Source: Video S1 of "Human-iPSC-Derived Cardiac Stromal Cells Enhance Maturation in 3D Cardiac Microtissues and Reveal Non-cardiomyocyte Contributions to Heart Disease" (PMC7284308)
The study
The authors build small scaffold-free 3D heart microtissues (5,000 cells each) from human iPSC-derived cells and test how the mix of cell types affects the cardiomyocytes.

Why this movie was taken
To compare contraction of two microtissue types. Top row, MT-CMEC: 85% cardiomyocytes, 15% cardiac endothelial cells. Bottom row, MT-CMECF: 70% cardiomyocytes, 15% endothelial cells, 15% cardiac fibroblasts. Left: greyscale transmitted-light image (phase contrast, 10x according to the methods; no fluorescent marker) with green arrowheads for local motion vectors from pixel displacement. Right: 3D surface plot of velocity (µm/s, height and colour) against position (µm); the colour bar runs from magenta/red (low) to blue (120), and its lower number can change between frames. The methods give 100 frames/s, 37°C, electrical pacing and a field of about 300 x 300 µm. The pacing rate in this clip (1 Hz in the methods, several rates tested in the paper) and playback speed are unsure; no clock is printed.

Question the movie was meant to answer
How do the speed and spatial pattern of movement during contraction and relaxation compare between the two microtissue types?

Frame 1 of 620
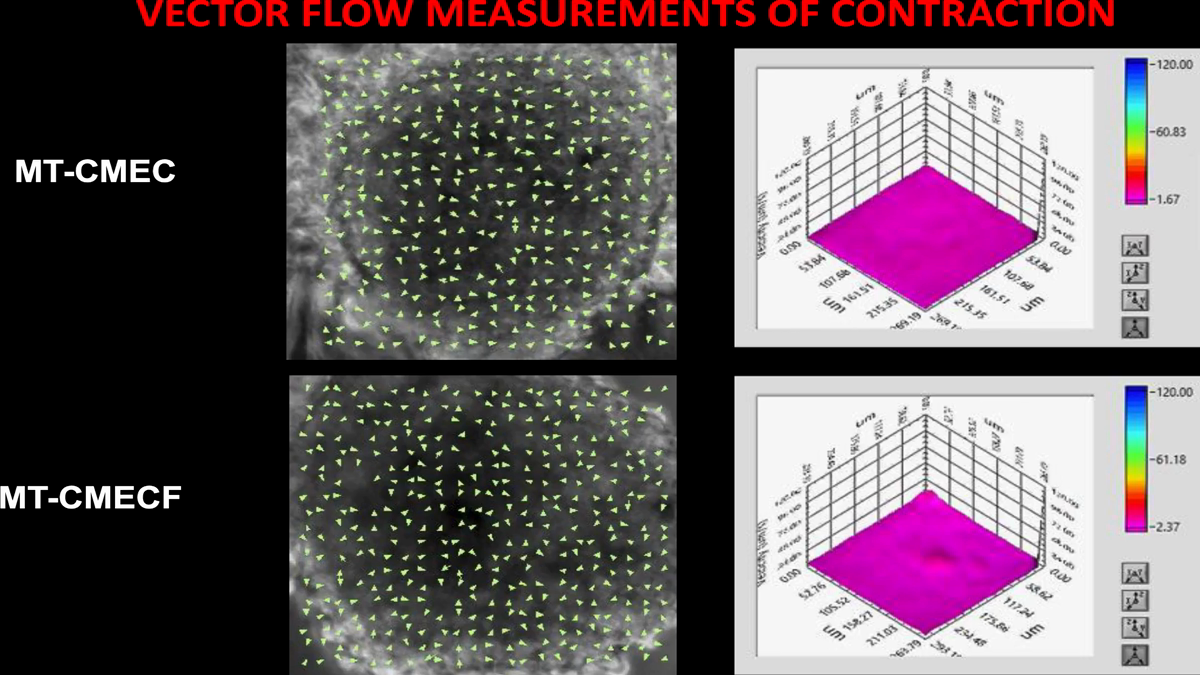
Both microtissues are mechanically quiet, most likely in diastole between paced beats. Each is a scaffold-free ball of human iPSC-derived cells whose thick, dense core transmits little light. Cardiomyocytes supply the force: a pacing pulse depolarises them, gap junctions spread the action potential, calcium enters and releases more from the sarcoplasmic reticulum, and myosin pulls on actin until calcium is pumped away and the sarcomeres re-lengthen. Endothelial cells do not drive the beat but can signal to the myocytes. The lower tissue swaps some cardiomyocytes for cardiac fibroblasts, which in other work deposit matrix, alter stiffness and can couple electrically to myocytes. The experiment asks whether that swap changes how fast, and how uniformly, the tissue shortens and relaxes.

At this moment neither tissue shows coordinated shortening: both velocity surfaces lie near the floor of a 120 µm/s scale, and neighbouring vectors mostly disagree in direction, as expected from residual jitter. MT-CMECF has a faint local rise near mid-field, too small to call contraction. Because velocity also falls to zero at peak shortening, one frame cannot prove rest. Speed is not force either, so fewer myocytes need not mean slower movement.

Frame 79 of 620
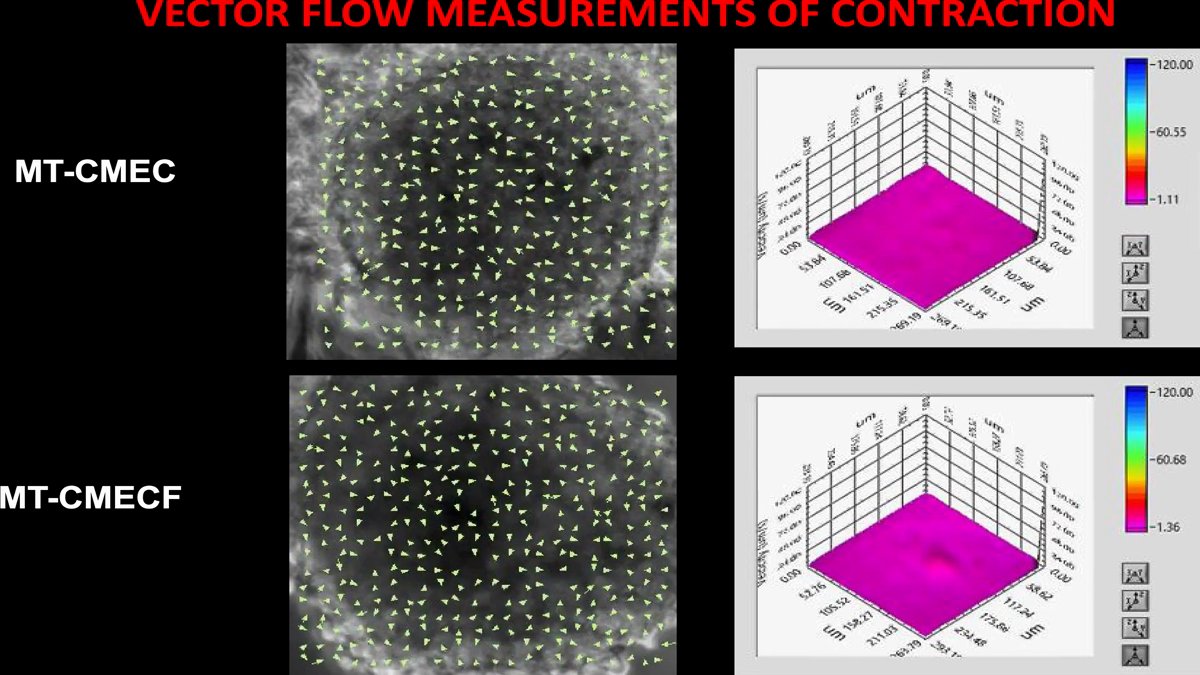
Both microtissues still look mechanically quiet, with no coordinated shortening or re-lengthening. The clip holds its first image as a still until about frame 61, so the matching outline over that stretch is no evidence of a long rest. Once it plays, the margins stay in place for the remaining frames, both velocity surfaces lie near the floor, and the vectors change direction without agreeing with their neighbours. That supports diastole over a momentary zero at peak shortening, for a short observed period and with no hidden beat within it. Cytosolic calcium is then probably low, with few myosin heads bound to actin, though the movie shows neither.

The faint rise in MT-CMECF persists at the same mid-field site. A local patch of slightly moving cells is possible, but something that stays fixed while the tissue rests more likely reflects unreliable tracking in the dense, low-contrast core. The small drop in each scale's lower number does not show deeper relaxation, and nothing yet separates the two compositions.

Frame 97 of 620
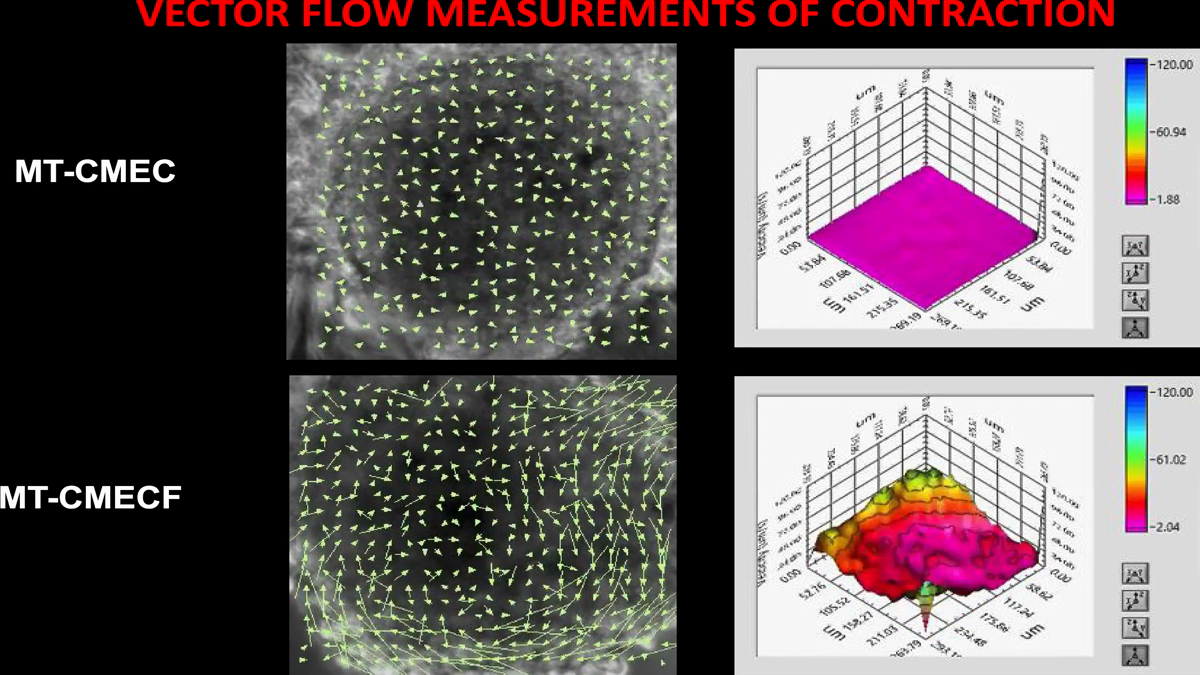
MT-CMECF has left diastole and begun a beat, while MT-CMEC stays at rest. The first longer, aligned vectors appear along one flank and the adjoining lower rim, and within a few frames the fast motion spreads around much of the periphery, reaching about 60 µm/s or slightly more locally. Starting from rest, this is most likely shortening: a paced action potential has probably released calcium in many coupled myocytes almost together.

The movement is uneven. Tissue near the upper corner of that flank moves inward, but the flank itself slides largely along the margin, suggesting a lopsided or twisting contraction, perhaps from uneven myocyte alignment or attachment. The slow core need not be inactive: opposing pulls can cancel near the centre, and its poor contrast weakens tracking. Early rim motion therefore does not map electrical activation.

MT-CMEC's silence cannot be read as slower activation, because the two recordings may not share a pacing clock.

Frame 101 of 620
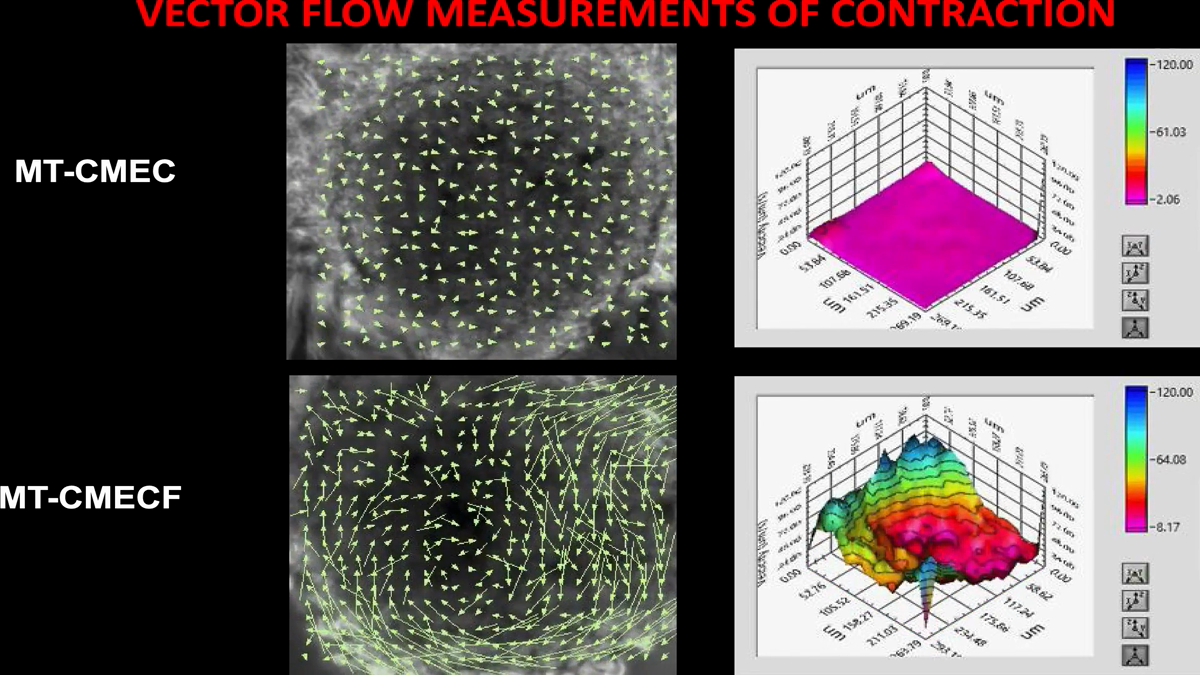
MT-CMECF is still accelerating into its contraction, as expected while calcium continues to recruit crossbridges and sarcomere shortening outpaces the tissue's elastic and viscous load. Peak speed along the active periphery climbs from about 60 to roughly 90–100 µm/s, with most of the gain early in the interval, so the tissue is probably nearing its maximum shortening speed. Playback speed is unsure, so this does not give an acceleration rate.

The core remains slowest, but its neighbouring vectors lengthen, and the rising lower number on the scale fits more of the tissue being drawn into motion. Vectors now curve around the core from the fast flank through the lower rim toward the opposite flank. This strengthens the idea of a twisting component over simple radial squeezing, although a projected image cannot reveal movement in depth.

MT-CMEC remains quiet. A slight rise at one corner of its field could be a beat starting, but is too small to call.

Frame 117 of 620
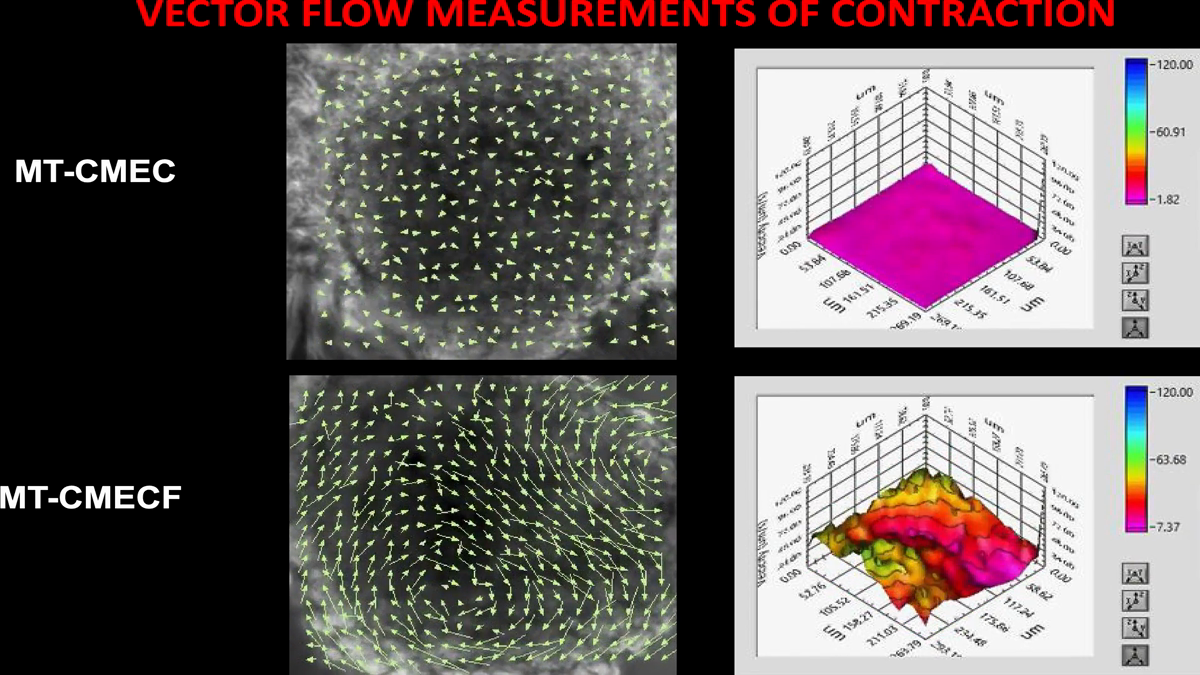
MT-CMECF has passed its peak shortening speed and is now slowing, probably still within contraction. Speed along the fast flank edges up slightly to about 100 µm/s, then falls steadily to roughly 50–60. Motion keeps circulating around the core in the same overall sense, and tissue near the upper corner still moves inward, with no general reversal to mark relaxation. Slowing is expected as shortening sarcomeres work against rising elastic load, while calcium removal may be starting; the movie cannot separate these.

The slowdown is uneven. The flank loses most speed, while part of the inner and lower tissue holds about 40–60 µm/s, so the velocity field evens out and the swirl looks more coherent, supporting twisting. Mid-flank vectors tilt more outward, perhaps because more strongly contracting neighbours pull on this region, or because it is beginning to re-lengthen.

MT-CMEC remains at rest: its slight corner rise vanished within a few frames, so it was not a beat starting.

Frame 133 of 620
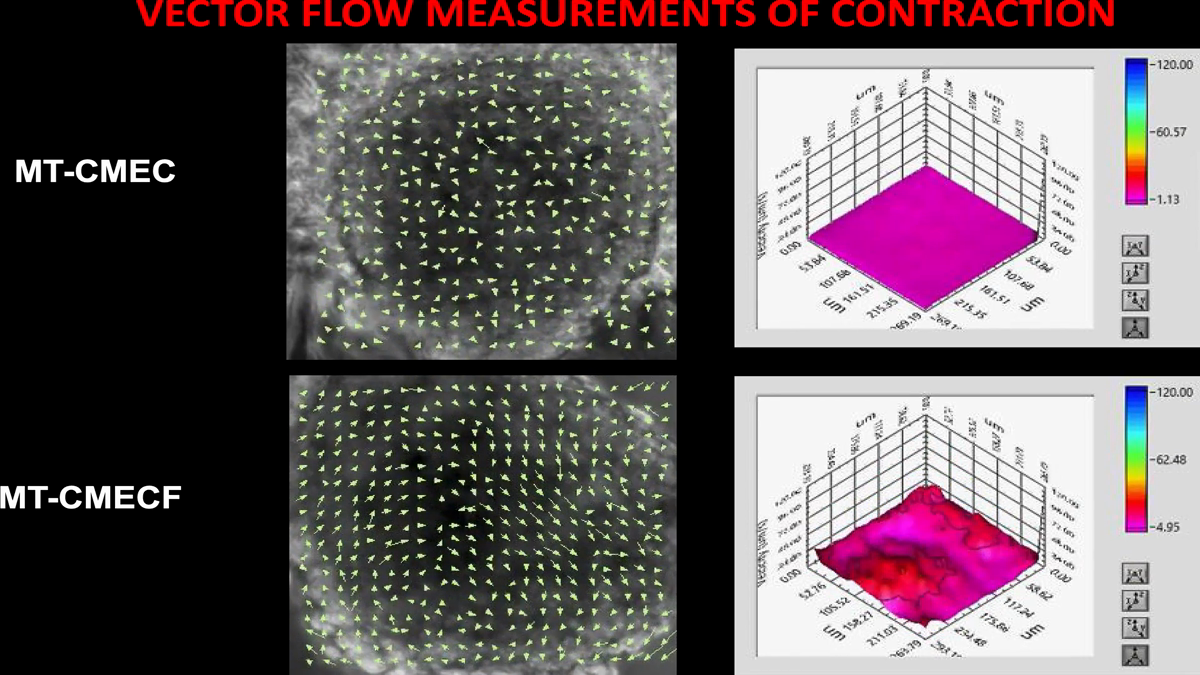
MT-CMECF is coasting toward peak shortening: its myocytes are probably still holding tension, but crossbridge force is coming into balance with the elastic load of the compressed tissue. Its fastest regions fall steadily from about 50–60 to roughly 25–30 µm/s, while the vectors keep nearly the same directions as they shrink, with one side still moving inward and the lower rim still flowing around the core. Without a general reversal, relaxation is not yet visible, even if calcium removal has probably begun.

The former fast flank quiets early, whereas a patch between core and flank moves longest, so regions do not finish together. Its outward-tilted vectors fade with the rest; re-lengthening should have sped them up, so being pulled by stronger neighbours now seems likelier. This slowdown spans more frames than the initial acceleration, consistent with abrupt activation followed by gradual loading.

MT-CMEC remains at rest, with only isolated flickering vectors.

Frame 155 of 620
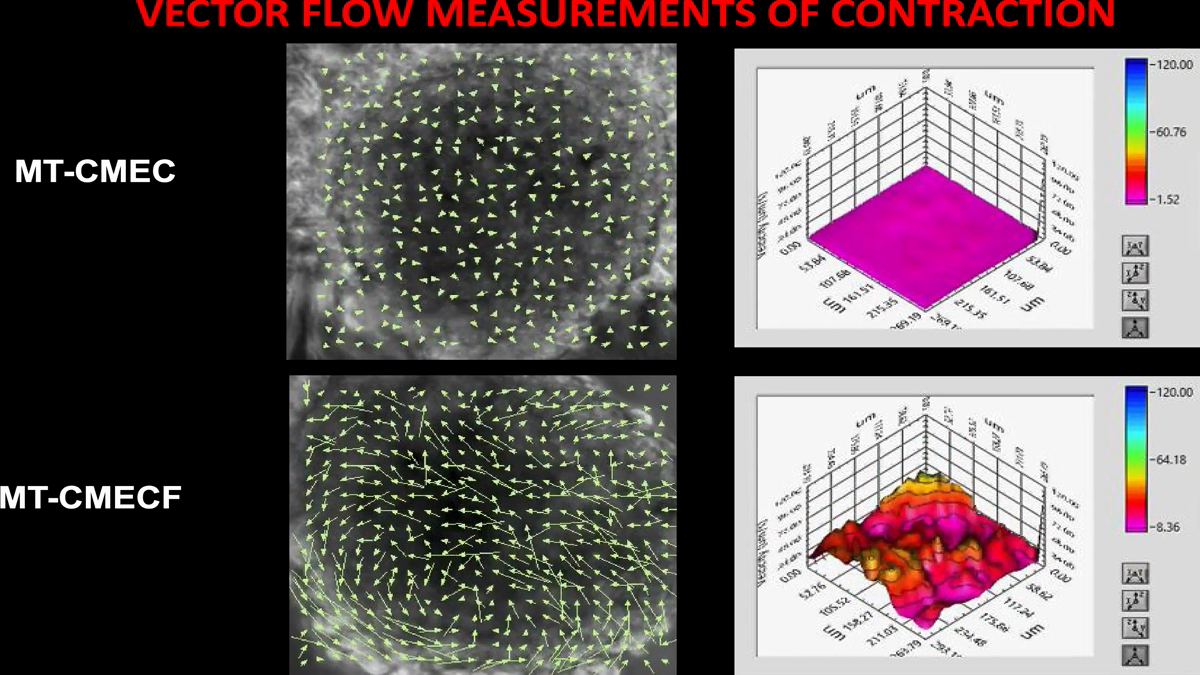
MT-CMECF has passed through peak shortening and begun to relax. Its speed sinks almost to the floor in a brief turnaround, then climbs across much of the tissue to about 45–50 µm/s in the fastest area, still rising. Many vectors now oppose their contraction directions: the side that moved inward now moves outward, while the opposite flank, previously tilted outward, now moves inward. That reversal favours recoil over a second beat. Calcium pumping back into the sarcoplasmic reticulum and export from the myocytes have probably lowered crossbridge force enough for stored elastic energy to re-lengthen the tissue.

The flank's inward return supports the idea that stronger neighbours had pulled it outward during contraction. Long vectors along the lower rim suggest that the twist is unwinding too. The more rugged velocity surface may reflect uneven regional release, but tracking errors in the poorly contrasted core could contribute.

MT-CMEC remains at rest, so relaxation cannot yet be compared.

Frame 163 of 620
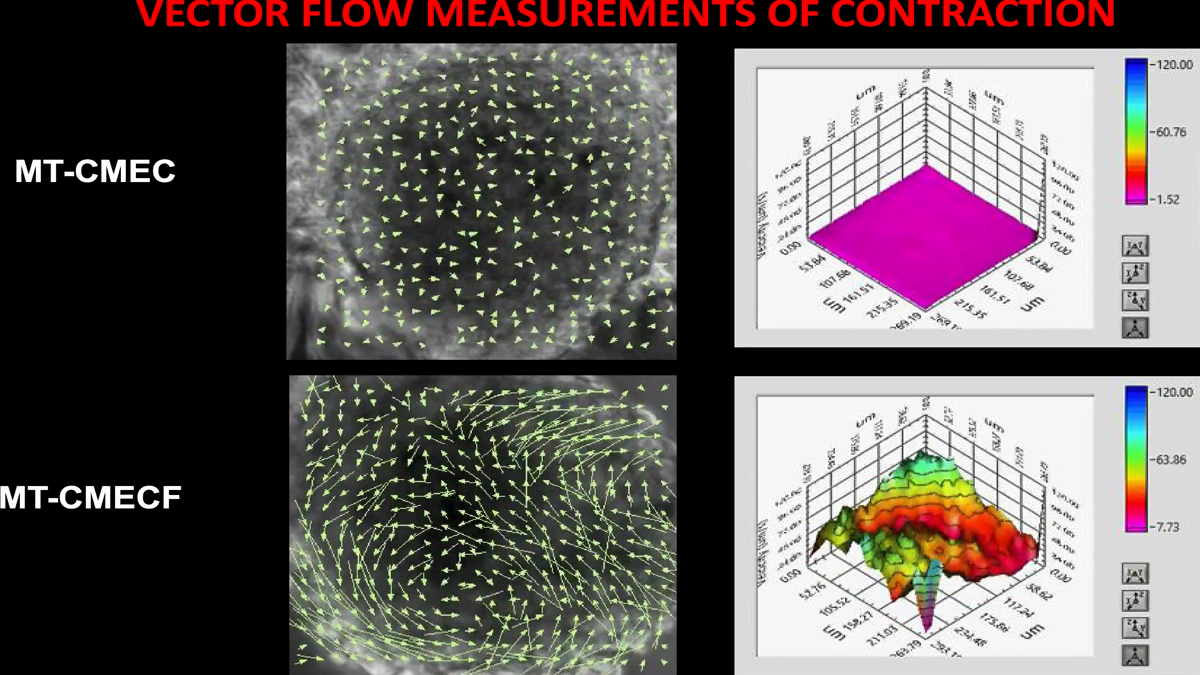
MT-CMECF is re-lengthening faster and over more of its volume, as expected when calcium removal lets crossbridges detach and stored elastic strain drives recoil. Its fastest flank rises from about 45–50 to roughly 75 µm/s. Most of that gain comes early and then levels off, so relaxation is probably near its top speed, so far below the roughly 100 µm/s reached in contraction.

Areas that were almost still at the start join within a frame or so, suggesting that tension falls nearly together across the coupled myocytes, though passive pulling by neighbours would look similar. Long vectors now bend around a slow off-centre region, which fits the twist unwinding rather than simple radial expansion. Fibroblast matrix could add to the recoil, but this movie cannot show that. The fast lower rim, itself moving at about 80 µm/s, meets a nearly motionless corner of the field, so the velocity surface plunges steeply there; the drop marks the edge of the moving tissue.

MT-CMEC remains at rest.

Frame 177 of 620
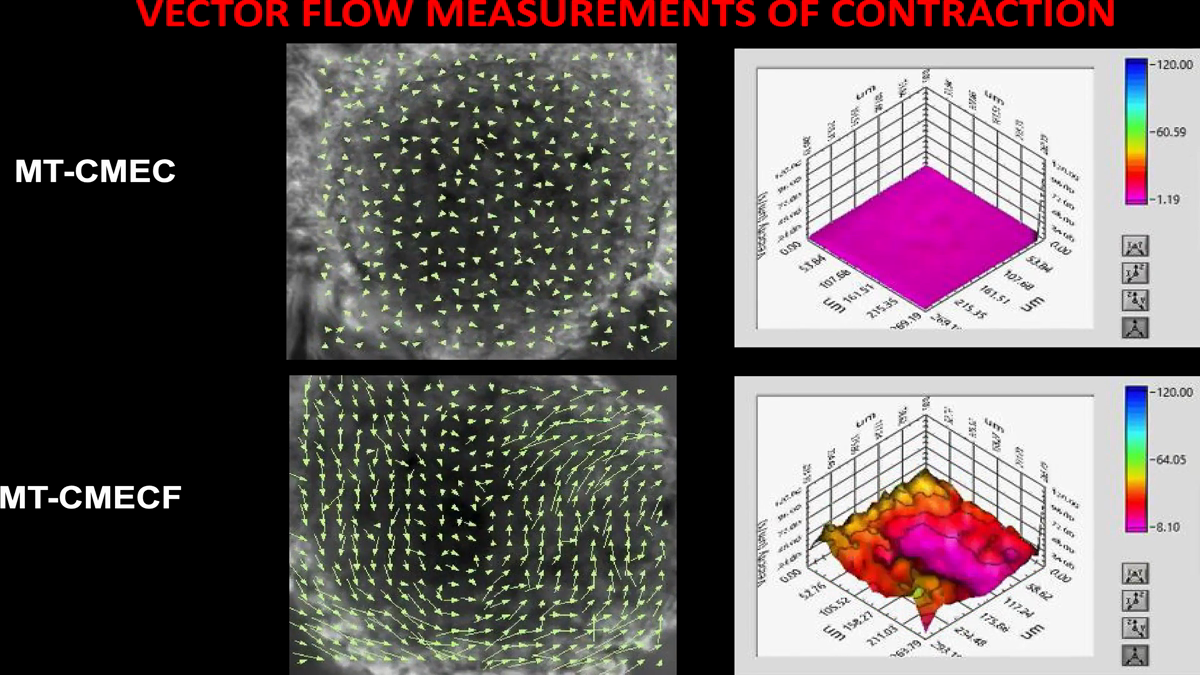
MT-CMECF has passed its fastest re-lengthening and is slowing toward its resting shape, probably because the elastic strain driving recoil is running out while viscous drag and any remaining crossbridges resist it. Its fastest flank peaks near 75 µm/s, with part of the lower rim briefly at about 90, before speeds fall to about 40–50. Relaxation therefore appears to have peaked below the roughly 100 µm/s of shortening.

The way it recoils also changes. The crossing, inward-directed vectors on one flank swing within a few frames to run along the margin, leaving a smoother circulation around a widening slow region near the core. That flank has probably finished its inward return first, so the unwinding of the twist now dominates. A slow centre is expected for rotation, so it need not mean inactive myocytes.

The steep drop between the lower rim and the still corner shrinks along with the rim's own motion, as a moving-to-still boundary should.

MT-CMEC remains at rest.

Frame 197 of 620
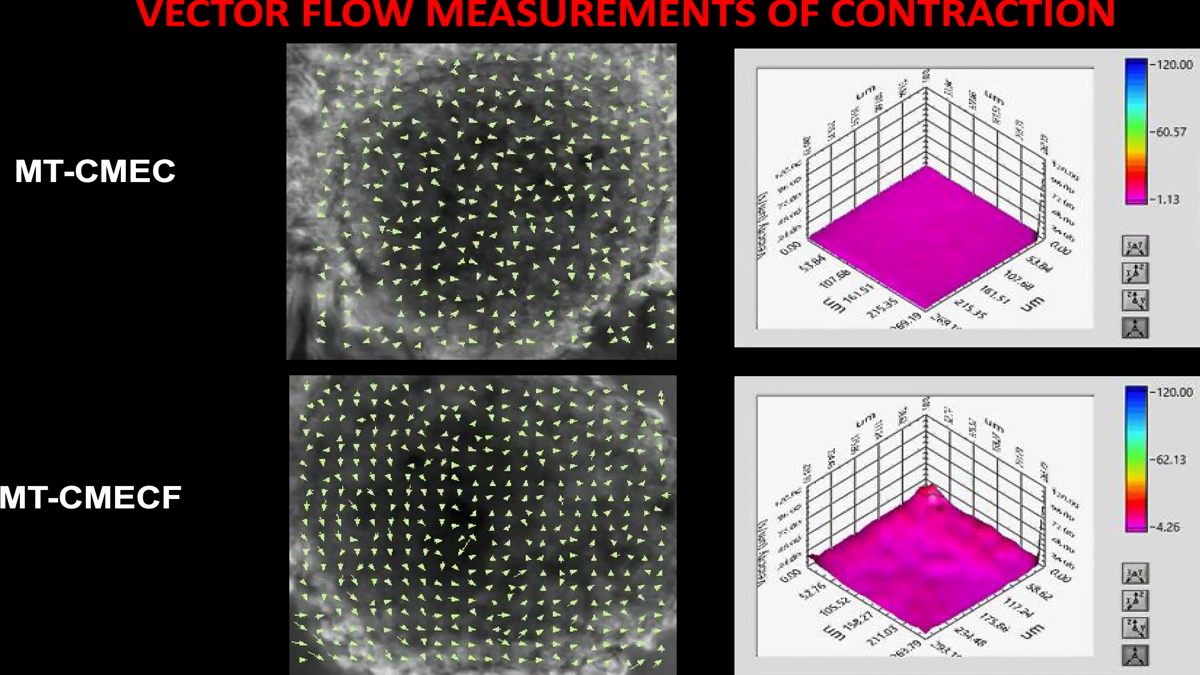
MT-CMECF is finishing its re-lengthening and settling into diastole: its myocytes have probably cleared most of their activating calcium, leaving little elastic strain to drive movement. Its fastest regions fall from about 50 to roughly 25–30 µm/s early in the interval, then fade more slowly almost to the floor. A quick drop followed by a long tail fits damped viscoelastic recoil, although a few slowly detaching crossbridges would also prolong it.

The vectors shrink while mostly keeping their directions, so the circulation dies away around the same slow centre without reversing into a new contraction. Movement lingers at the periphery, with short aligned vectors on one side and along the lower rim. By the end neighbours increasingly disagree, as in the earlier quiet period. Relaxation appears to take roughly as many frames as shortening, but the turnaround is not timed precisely enough to rank them.

MT-CMEC remains at rest, so the two compositions still cannot be compared.

